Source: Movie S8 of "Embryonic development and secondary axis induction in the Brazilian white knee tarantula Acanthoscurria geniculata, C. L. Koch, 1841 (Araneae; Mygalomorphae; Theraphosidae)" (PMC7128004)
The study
The author describes the embryonic development of a tarantula, Acanthoscurria geniculata, using fixed and live embryos, and compares it with a second tarantula species, Brachypelma albopilosum, and with other spiders.

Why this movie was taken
It is part of the basic live description of development, here in B. albopilosum. No experimental treatment is mentioned. Two whole embryos lie side by side, both seen from the top. They are imaged with transmitted light and no fluorescent marker: areas that let less light through look darker. In the general method, embryos are glued to the membrane of a culture dish, covered with oil and filmed at about 25 °C. The film starts at stage 2 of the author's staging. The clock printed at top left is in minutes, from 0 to 14640 (about 10 days); distinct frames are about 40 min apart, worked out from the clock and frame count. No scale bar is shown.

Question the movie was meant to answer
How does the appearance of the whole embryo change over these days, when and where do changes happen, and do the two embryos behave alike?

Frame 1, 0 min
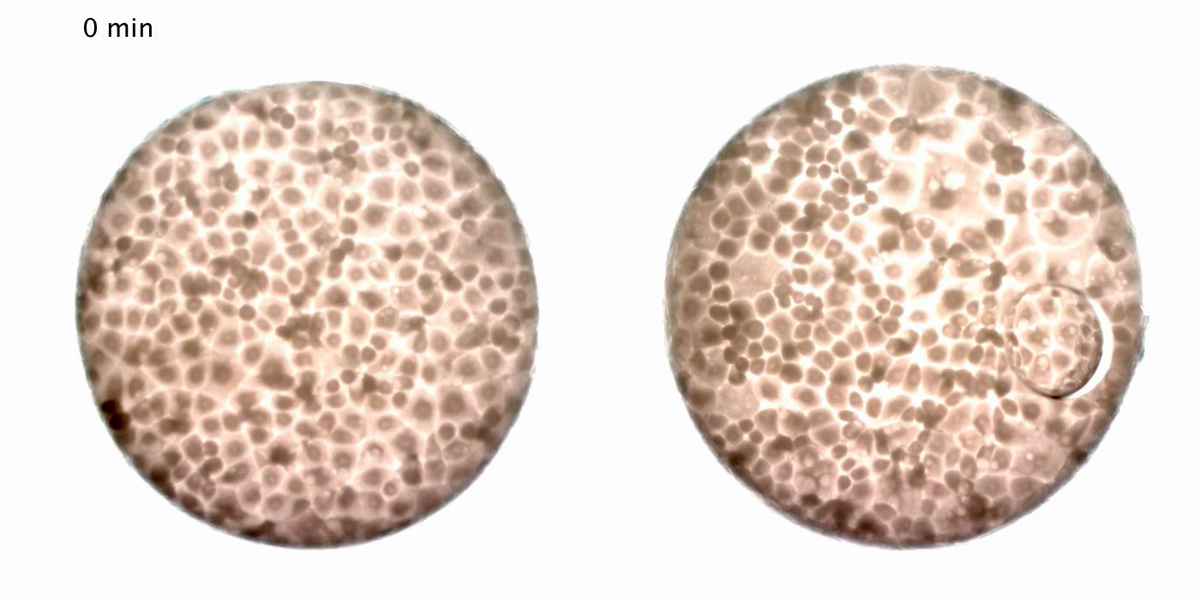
Each sphere is a whole tarantula egg: a thin chorion and vitelline membrane around an embryo that is mostly yolk, the food store for weeks of development. In spiders generally, cleavage nuclei with small islands of cytoplasm (energids) multiply and rise to the surface to form a blastoderm. Cells later gather on one side as a germ disc, from which the germ band forms. The film follows this unperturbed over about 10 days and asks whether two embryos at the same stage keep the same timetable and pattern.

Both embryos are at stage 2, still without a visible axis. Hundreds of rounded or polygonal bodies cover each one, blocking light while it passes through the paler seams between them. They are probably yolk-filled energids or young blastoderm units rather than plain yolk spheres: in other films of this species, dark bodies like these come to fill polygonal fields at the egg surface as the embryo contracts. Several have a small pale centre that could be a nucleus. They are too evenly spread to mark a germ disc.

The contents reach the egg's outline, but a top view would hide fluid lying above the embryo, and in side views of this species contraction leaves a clear perivitelline dome there.

The second embryo is less evenly covered, with paler areas and large pale bodies, perhaps normal variation between eggs. Its sharp-edged circle, showing a miniature of the surface pattern, is probably a droplet or bubble acting as a lens, not an embryonic structure.

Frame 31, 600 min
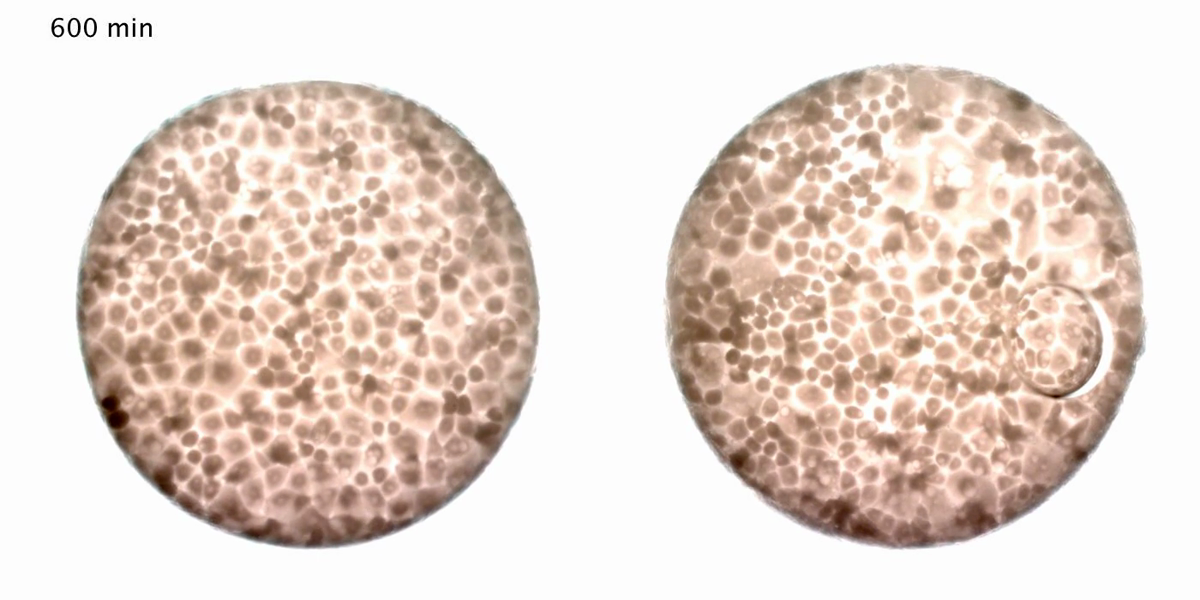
Over these ten hours both embryos multiply their surface units without showing an axis, probably by the last rounds of cleavage that build the blastoderm. Broad, pale bodies round up and are replaced by groups of smaller, darker ones within an hour or two. In the first embryo this happens near the centre, where one flattened pale body and its neighbour give way to three or four small round bodies between 520 and 600 min. The typical surface unit becomes about a sixth smaller in the first embryo and almost a quarter smaller in the second, which also changes more from frame to frame. Many neighbours, such as the dark pair at the first embryo's margin, hardly move. The divisions are scattered in place and time, with no coordinated flow or wave.

Some bodies have a small pale centre that could be a nucleus, but without a nuclear label I cannot follow mitosis itself. Neither embryo shows a germ disc: the second embryo's brightening clear patch was already there at the start, so it more likely reflects sparse cover than gathering cells. The outlines stay steady from above, which does not test for fluid above the embryo.

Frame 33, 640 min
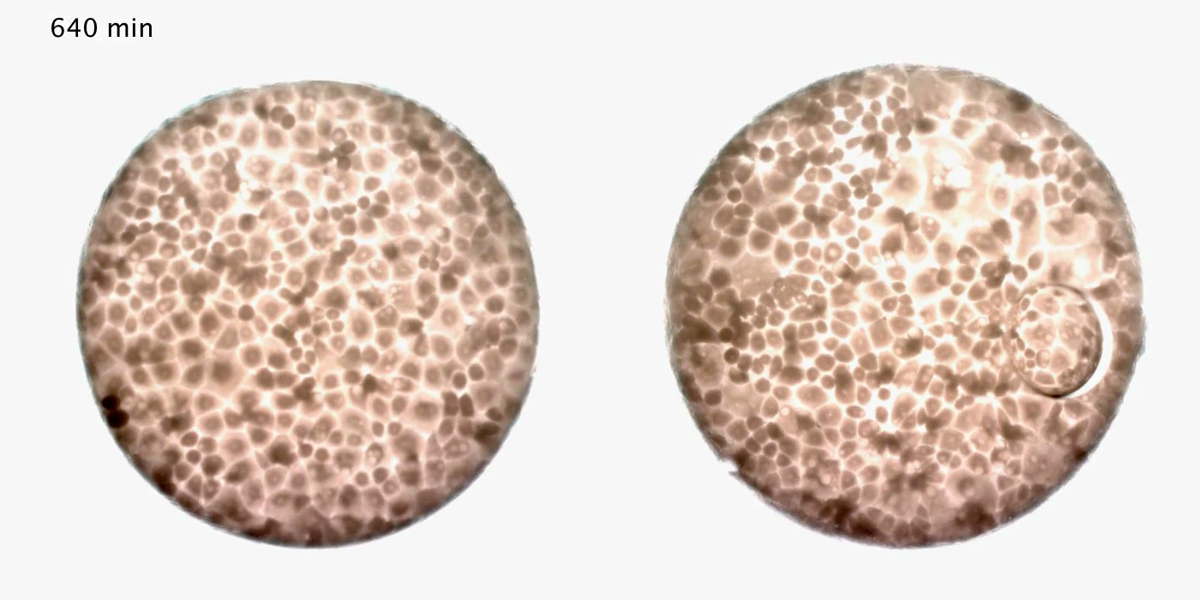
Neither embryo visibly moves to a new stage in these 40 minutes. Nearly all surface units keep their places and neighbours, and only a few near the middle of the second embryo shift slightly or change outline. The second embryo's large pale body and the cluster of small units beside it hold their arrangement, as does the first embryo's dark marginal pair, and the small round group that formed near the first embryo's centre has not regrown. Division of the surface units is therefore scattered, with few changing in any one interval, which fits the gradual build-up seen earlier and argues against a fast flow or contraction wave now.

A small notch appears at the second embryo's margin, but nothing spills out and the units just inside stay put. It probably comes from background masking, since the background shade changes too, rather than a torn envelope. Still no germ disc or axis can be seen.

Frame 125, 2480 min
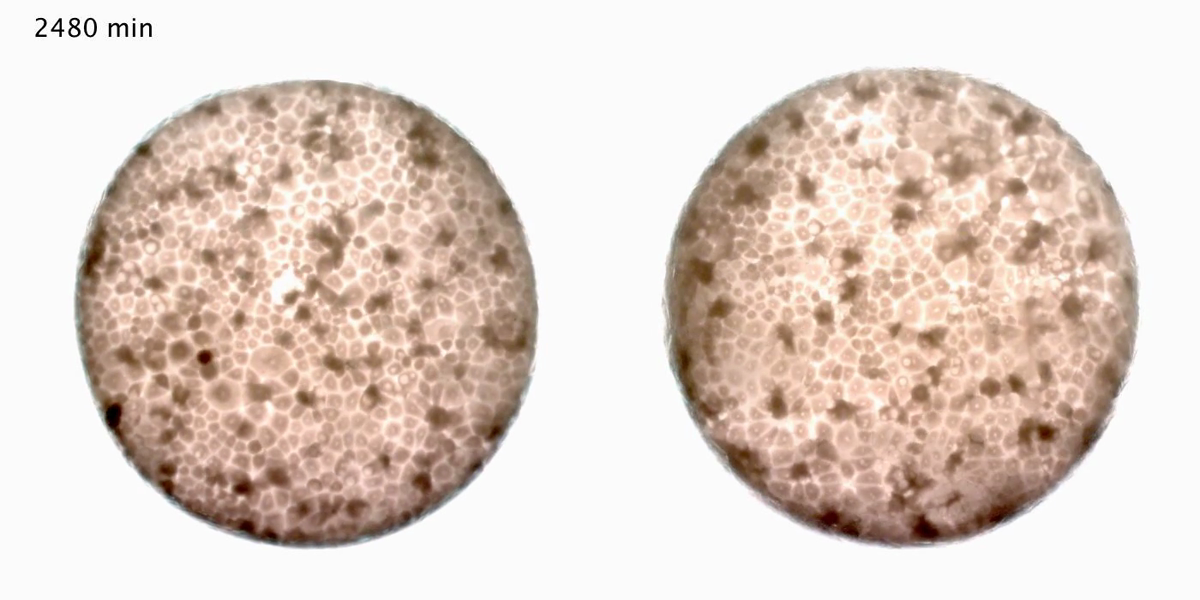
Over about 31 hours both embryos divide their surface into a more even, tightly packed mosaic, which is probably the blastoderm taking shape. Units repeatedly round up, appear as small dark groups, then flatten into paler polygons. The typical territory shrinks by more than half in the first embryo and by about a third in the second, which led early and is caught up by 2480 min. Many polygons hold a single small pale centre, where a nucleus would be expected, though no label confirms it.

Compact dark clumps stand out at scattered positions and stay dark while their neighbours pale, so brighter illumination alone cannot explain the contrast. Some have radiating edges. They could be small groups of yolk-rich cells or energids, or stacked material below the surface sheet. In the first embryo a clear gap, as though not yet covered by cells, opens near the centre from about 2120 min. The second embryo's clear patch and large pale body persist to about 2160 min and are largely filled by 2480 min, which supports sparse cover rather than an early germ disc. Neither embryo shows an axis.

The second embryo's circle shrinks by 1560 min and is gone by 1840 min, confirming that it was not embryonic tissue.

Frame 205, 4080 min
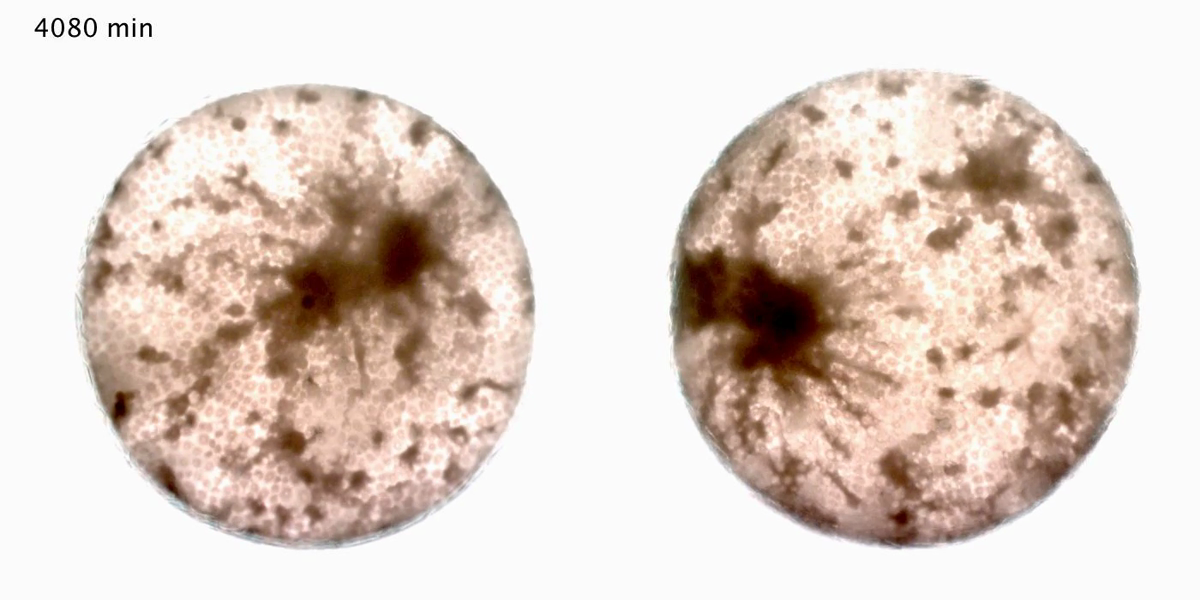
Both embryos now complete a regular mosaic of small polygons, then gather light-blocking material into a few dense masses, probably cells forming the primary thickening at the future germ-disc centre. Until about 3280 min surface polygons become smaller and more alike, most with one pale centre, while clumps merge into strings. The second embryo's main mass then darkens from about 3440 min at the margin and extends inward, fringed by radial streaks; a smaller aggregate persists elsewhere. The first embryo follows about five hours later, darkening most after 3760 min, with two foci joined by a dark bridge.

The gathering is real movement: from 3520 to 4080 min the surface pattern around the first embryo's foci converges on them from both sides and from the far half of the egg, by up to a tenth of the embryo's diameter. The streaks are probably files of cells drawn along with it. In a related tarantula filmed in the same study, cells stream together in the same way; in a house spider, by contrast, the germ disc forms mainly through cell-shape change [PMC4982120]. Cells inside the dense cores are not resolved, so yolk may contribute to their opacity.

A very dark round body slides across the first embryo but reaches the top of the egg by about 3360 min, before the masses darken, and then stays there. It is probably a droplet floating under the envelope and says nothing about inward transport.

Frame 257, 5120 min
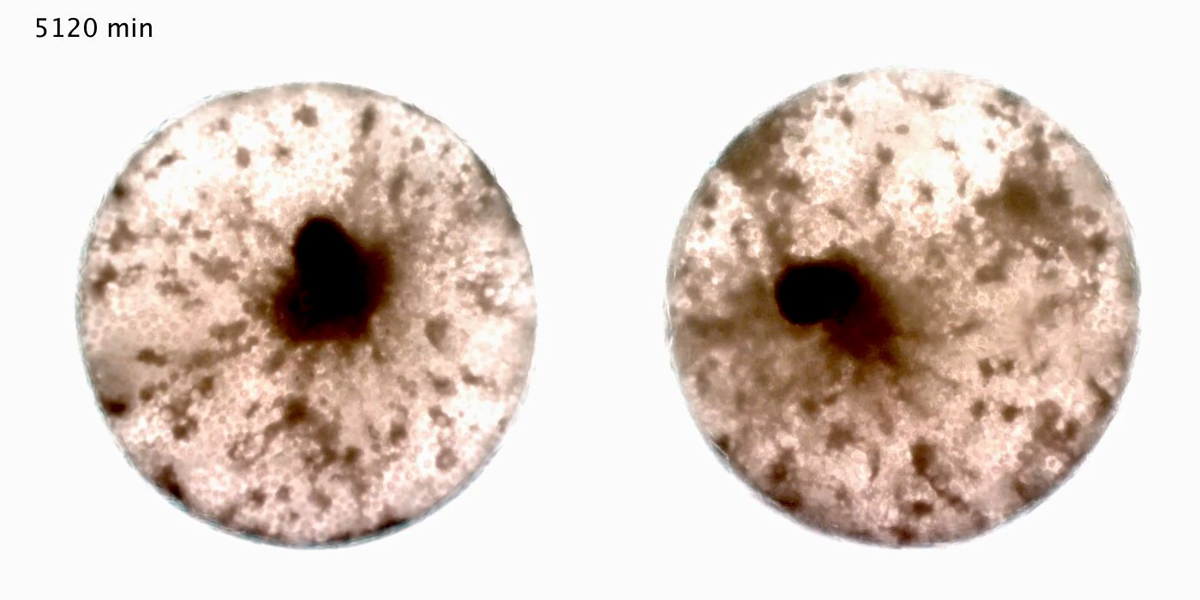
Each embryo now compacts its main aggregate into one dense, off-centre body, very probably the primary thickening. In the first embryo, the two foci joined by a bridge fuse by about 4400 min, so they were not lasting separate centres. In the second, the band to the margin thins and breaks up as the mass pulls together. Both cores darken fastest up to about 4400 min, then grow rounder and sharper-edged. Radial streaks shorten and fade, as expected if cells have been drawn in. Scattered clumps in the first embryo also keep converging, by up to a tenth of its diameter. Those in the second drift further, mostly in one direction, so a slow roll of that embryo probably adds to the convergence and carries the thickening away from the margin.

Late in the interval a compact rounded body begins to stand out from one side of each thickening, by about 4880 min in the second embryo and 5040 min in the first, leaving a softer halo beside it. Radial symmetry is therefore starting to break, though the body has barely moved. The surface around the thickening also begins to darken, perhaps as cells start to spread outward. Individual cells are not resolved. The second embryo's smaller aggregate fades, favouring one dominant centre, although a new marginal patch darkens.

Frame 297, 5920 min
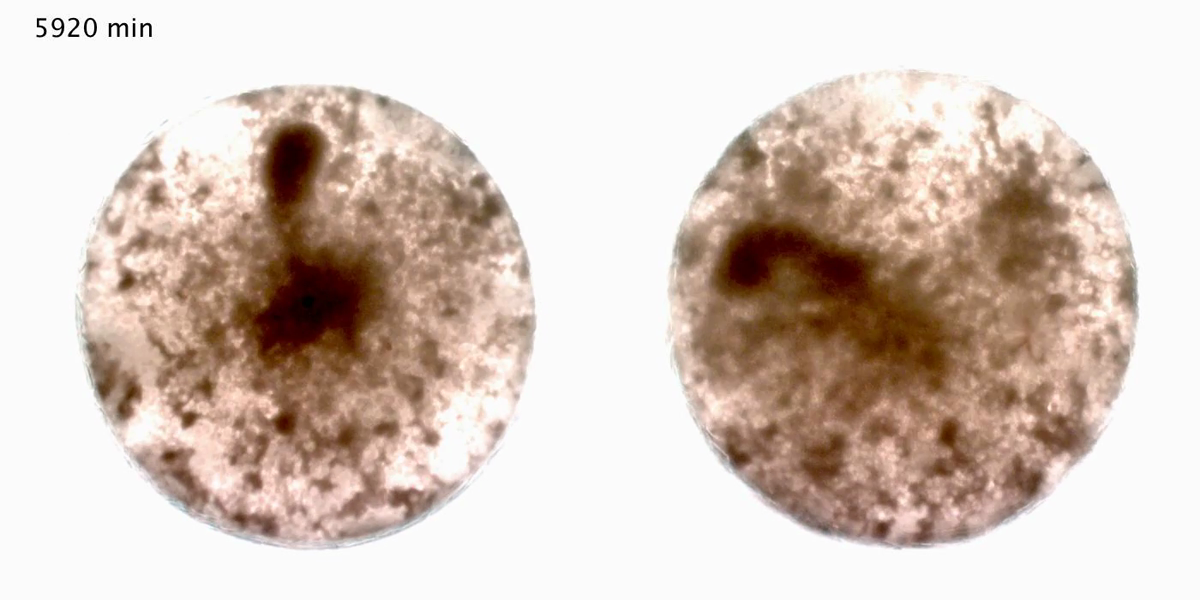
Each embryo is breaking its radial symmetry while cells spread out beneath its surface, so cumulus migration and gastrulation are probably under way together. A compact body leaves the dense centre and travels toward the margin, very probably the cumulus. In other spiders, this group of BMP-secreting mesenchymal cells migrates from the germ-disc centre to its rim and organizes the dorsoventral axis [PMC5574703]. Individual cells and signals are not visible here.

The first embryo's body elongates into a club by 5360 min, then advances over the surface, covering about 11° of the egg's curve in the last six hours, until only a thin, paling stalk links it to the ragged mass left behind. The second embryo's rounded head moves mostly after 5360 min, trailing a broad, curved tail. Scattered clumps do not travel with either body, so this is directed migration, not rotation.

Meanwhile tissue around each thickening becomes hazier and hides the polygons. About a quarter of the egg's diameter away, transmitted light falls by about a quarter, while the remaining centres become less opaque. In the first embryo the darkening is strongest near the centre and weakest far out. Material is therefore leaving the thickening and spreading, as gastrulating cells do in the related tarantula filmed in the same study. A clear disc boundary remains unseen.

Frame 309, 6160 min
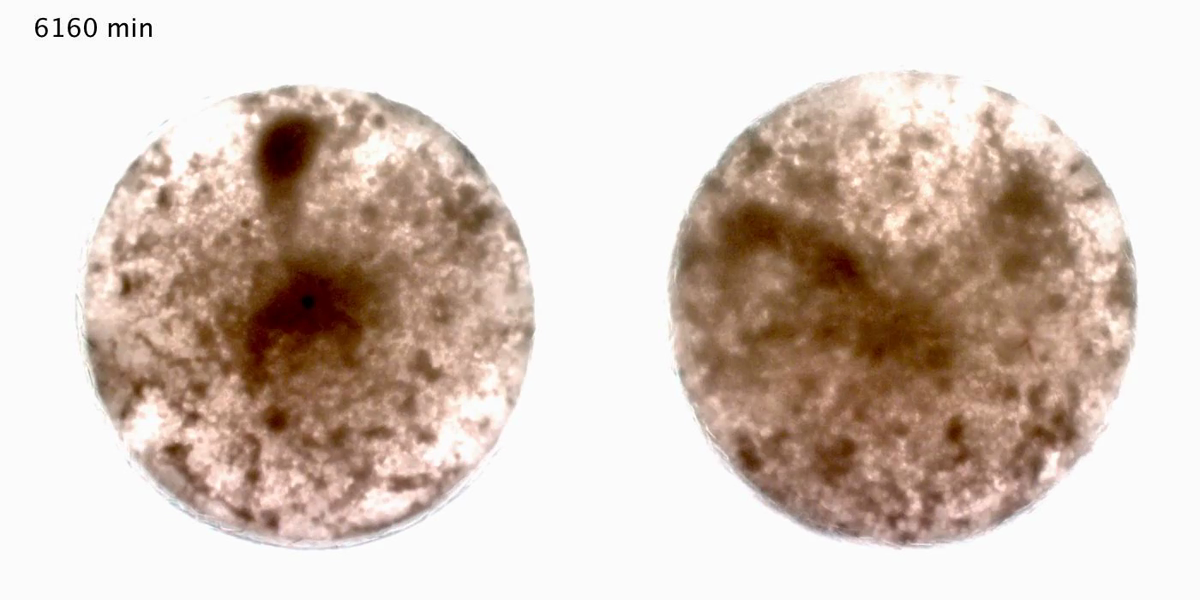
The second embryo's cumulus now seems to be breaking up, while the first embryo's is slowing but still compact. In the second embryo the rounded head loses opacity steadily from about 5960 min. Its hooked tip fades first, leaving a faint band with one denser knot in the former tail. Nearby clumps stay dark and in place, so neither defocus nor rotation easily explains this. The cumulus cells are probably dispersing beneath the epithelium, though sinking into yolk would look similar. In other spiders, cumulus cells disperse after migration and end up at several places in the opisthosoma [PMC9574639]. This head fades well short of the margin seen from above; the disc rim itself is not visible. No dorsal field is clear here.

The first embryo's head still creeps toward the margin, at a little over 1° of arc per hour instead of almost 2°, and its stalk pales further. Its central mass loosens and spreads while the haze over the surrounding disc deepens, which fits gastrulating cells continuing to leave the thickening. The second embryo thus remains a few hours ahead along what looks like the same sequence.

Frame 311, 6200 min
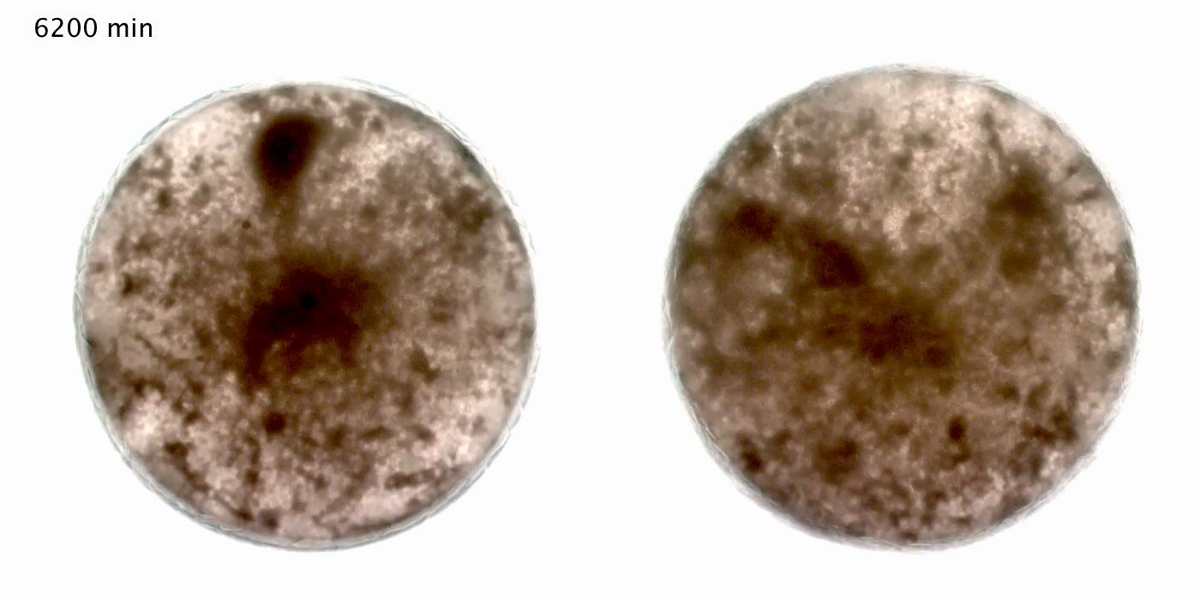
Neither embryo clearly enters a new phase in these 40 minutes. Both darken together, including yolk far from the cumulus, and the envelopes stand out more sharply, so this is a change in exposure, not cells or yolk gathering again at the germ-disc centre.

The first embryo's probable cumulus keeps its compact, tapered shape and nearly the same distance from the margin, which supports the idea that its migration has slowed or stopped. Its pale stalk and the arch-shaped central mass also hold their outlines, so the loosening reported earlier does not visibly advance.

In the second embryo, the remnant of the cumulus looks slightly more divided, with a weaker link between the fading outer patch and the inner knot. Cells could still be dispersing there, but so small a difference across an exposure change is weak evidence. Surrounding yolk clumps stay in place, so neither embryo has rotated, and no dorsal field is evident yet.

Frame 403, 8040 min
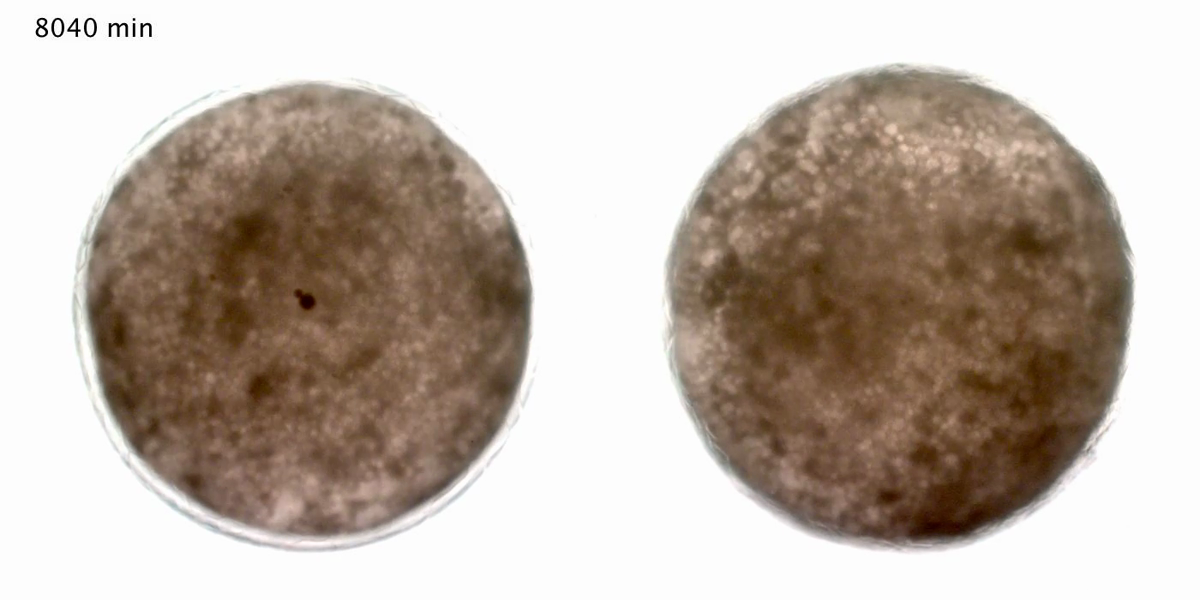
Both embryos now open a dorsal field and begin turning the germ disc into a bilateral germ band. The first embryo's cumulus had slowed, not stopped: it speeds up again after about 6400 min, covers about 12° of arc in six hours, lies flattened along the margin by 6800 and is nearly gone by 7120. It probably dispersed, passed around the embryo's curve, or both. Tissue on either side of its path moves apart by more than a tenth of the embryo's diameter between 6200 and 7120 min, and a sector of pale, distinct yolk widens in its wake. The second embryo shows a similar patch beside its fading cumulus by 6480, so it still leads slightly. In other spiders, arrival of the cumulus at the rim induces this opening [PMC5574703].

The dense centres break up, but their remnants do not simply fade. From about 7440 min central tissue in each embryo slides toward the side where its cumulus vanished, by roughly a tenth of the diameter by 8040, while flanks on the opposite side draw together. That combination fits convergent extension of the germ band, known from other spiders [PMC9574639], though a slow roll could add to it. The haze over both embryos deepens abruptly at 7720 min through a focus change, so it is weak evidence for a spreading sheet.

The first embryo draws slightly away from its envelope, suggesting perivitelline fluid. Its fixed central dot, unmoved while tissue slides beneath it, is probably a droplet, not a cell.

